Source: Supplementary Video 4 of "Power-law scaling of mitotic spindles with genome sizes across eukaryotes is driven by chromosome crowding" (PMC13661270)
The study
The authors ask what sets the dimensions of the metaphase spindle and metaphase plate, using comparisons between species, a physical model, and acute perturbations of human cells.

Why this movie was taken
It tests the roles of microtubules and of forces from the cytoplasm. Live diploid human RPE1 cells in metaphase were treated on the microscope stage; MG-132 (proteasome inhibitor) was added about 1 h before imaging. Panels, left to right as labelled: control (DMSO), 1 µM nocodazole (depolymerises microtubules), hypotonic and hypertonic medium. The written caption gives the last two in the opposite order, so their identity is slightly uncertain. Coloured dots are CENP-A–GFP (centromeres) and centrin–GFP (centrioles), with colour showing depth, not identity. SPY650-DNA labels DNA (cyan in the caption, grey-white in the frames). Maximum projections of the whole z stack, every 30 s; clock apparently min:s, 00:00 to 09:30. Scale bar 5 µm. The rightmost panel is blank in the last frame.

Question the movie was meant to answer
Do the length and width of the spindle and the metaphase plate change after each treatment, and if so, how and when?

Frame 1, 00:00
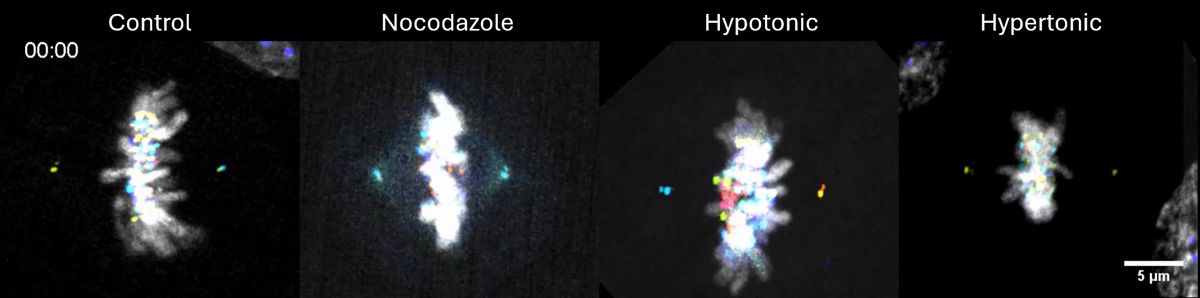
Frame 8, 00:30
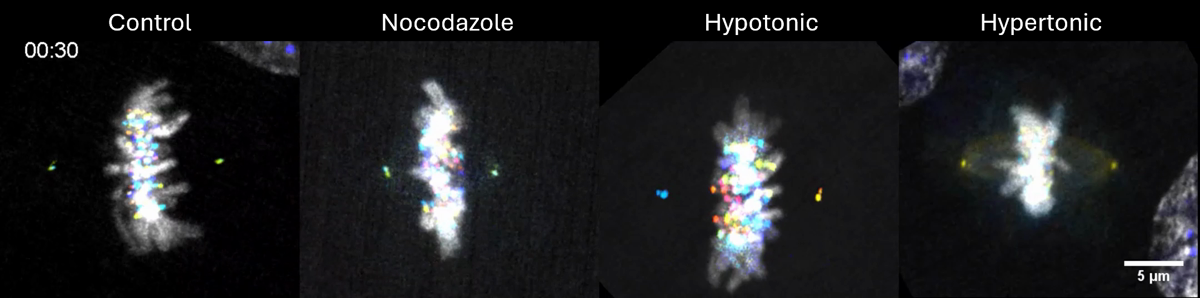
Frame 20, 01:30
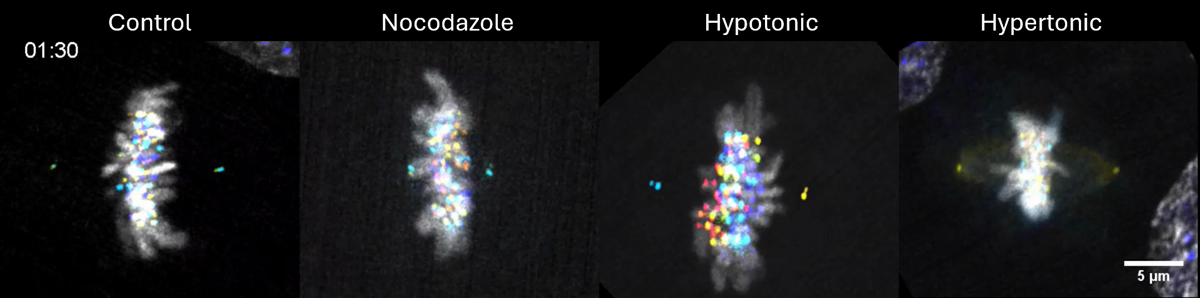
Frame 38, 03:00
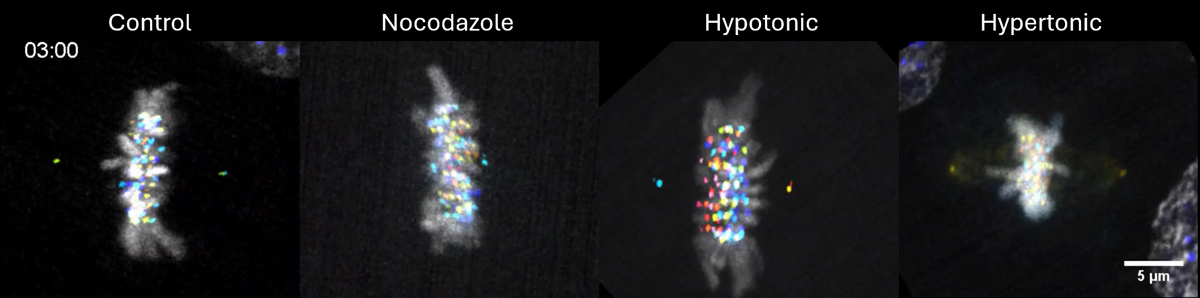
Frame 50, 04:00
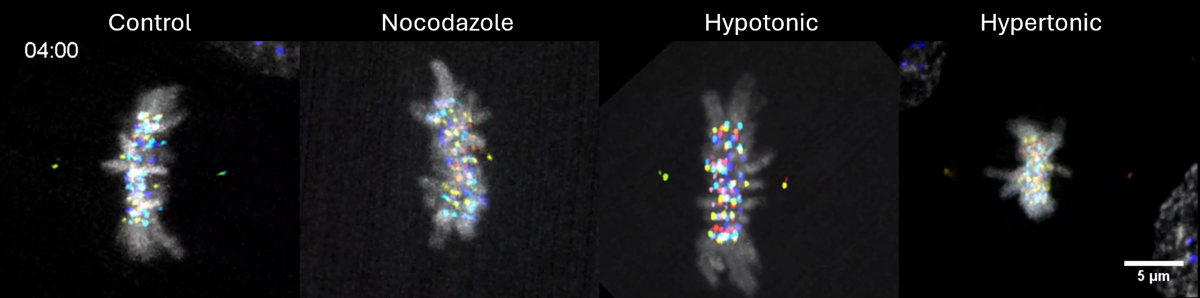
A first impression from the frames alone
Both osmotic spindles change length with a delay and a mid-movie peak rate, not as an immediate first-order relaxation. Frames: from my earlier pole readings, hypertonic spacing rises about 12.9 to 13.5 µm by 01:30, 14.6 by 03:00, 17 by 05:00, 19 by 06:30, 20.2 by 08:00 and 20.7 by 08:30. It is therefore slow first, fastest around 04:00-06:30 (about 1.3 µm/min), then slower. Hypotonic shortening also starts slowly (13.4 to 12.6 µm by 01:30), is fastest around 03:00-04:00, and then eases, although tilt complicates its late values. Inference: if a step change in tubulin concentration simply reset the balance of growth and loss, change should be fastest at the start. A lag suggests slow medium exchange, or a downstream step such as a change in flux, motor sliding or kinase signalling. The hypertonic slowing could also mean that the poles reach the cortex of a smaller cell.

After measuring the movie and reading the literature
Salt-shocked spindle lengthens slowly first, then faster
In the single cell filmed in concentrated medium, the division spindle stretched slowly at first, sped up more than twofold until about five minutes, then slowed; the single cell in diluted medium shortened its spindle without a clearly delayed peak, and the cause was not tested in either.

A metaphase spindle holds its length by balancing microtubule growth, loss and sliding. If a salt shock changed tubulin concentration in one step and the spindle simply relaxed, the poles should move fastest at the start. The first reader saw the opposite in two cells. It holds for one of them. What causes it is untested: the movie has no volume, medium-exchange, tubulin or flux signal, and one cell per condition.

In the hypertonic cell the centrioles separate from 12.8 to 20.7 µm. The rate climbs from 0.56 to 1.35 µm/min at about 5 min, then falls to 0.83. A logistic curve fits to 0.05 µm; a first-order step does not. It is gradual acceleration, not a silent delay. The poles stay at nearly the same depth colour, so tilt is an unlikely cause, and both half-spindles lengthen. In the nocodazole panel the poles collapse fastest in the first interval, so the format can show an immediate response. The untreated cell's drift under 1 µm also prefers a logistic fit, so the evidence is the size of the rate change, not the curve name.

The hypotonic cell does not securely show a delayed peak. Only 30 s are flat, the steepest single interval is 0.5-1.0 min, and the rate is then broadly level to 3.5 min. Smoothed tilt corrections keep a slower start; unsmoothed ones move the fastest phase early.

Why would the hypertonic spindle accelerate? Its plate is still shortening, with midpoint near 3 min and end near 5 min, and a spindle slowly following that compaction reproduces much of the curve. That resembles the first reader's own refuting condition. Against it, the free logistic fits better, the model is flexible, and plate thickness settles by about 2 min, which would favour a step inside the spindle. Pole contact with the cortex cannot be tested.

The paper already reports that hypertonic elongation is gradual after immediate narrowing and that hypotonic shock has no immediate effect, and it invokes microtubule dynamics and tubulin availability. Its figures could not be opened, so the curve shape may already be plotted. A 2025 study found matching directions of effect, but hours after treatment. What remains is a rate profile in one cell with an unstated start delay: a prompt to re-fit the authors' 27 hypertonic cells.

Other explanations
1. Downstream spindle step (flux, sliding, nucleation, kinase signalling) after a fast volume change, ~33%. For: ~3 µm of elongation after the plate stops shrinking; plate thickness settles by ~2 min; authors report immediate narrowing, then gradual elongation. Against: no flux, motor or microtubule readout.
2. Slow medium exchange alone, ~12%. For: solutions added on stage; time from addition to first frame not stated. Against: nocodazole, also added on stage, acts at once, though that is a different addition and one cell; acceleration lasts ~5 min.
3. Tilt or projection. Hypertonic <5%. Hypotonic: can remove or move the claimed peak.
4. Centrosomes leaving the spindle body, ~5%. For: GFP haze between pole and plate disappears mid-movie. Against: centriole signal fades as well (left 153 to 57, right 109 to 23), so bleaching suffices.
5. Late slowing from pole-cortex contact: cannot tell; no cell edge resolved. Approach to a new steady length is equally possible.

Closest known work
Nearest, opened in passages: PMC13661270 (the source). Same: gradual, non-immediate osmotic length change in RPE1 metaphase cells. Left as new: only the rate profile (acceleration, then slowing) in one hypertonic cell, and that only if Fig. 5b does not already show it.
PMC12173940, opened in passages: hypo-osmotic dilution of embryonic stem cells shifts nucleation to centrosomes and reduces spindle volume; hyperosmotic challenge rescues small spindles in differentiating cells. Same direction; differs in being measured 1-2.5 h after treatment.
PMC12478053, not opened (search abstract only): model of flux and metaphase spindle length; no osmotic data in the abstract.
Ten searches showed no paper describing sigmoidal spindle length after acute osmotic shock; this is a title/abstract search only.

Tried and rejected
Whole-spindle tilt as cause of the hypertonic curve. Repeated frames (each clock time used once). Pure exponential, lag+exponential and two-step models for hypertonic. Finding a cell edge to test pole-cortex contact: not resolvable. Hypotonic plate width: depends too strongly on threshold and fading. A shared lag in both osmotic cells: dropped, because the hypotonic timing depends on the tilt correction.

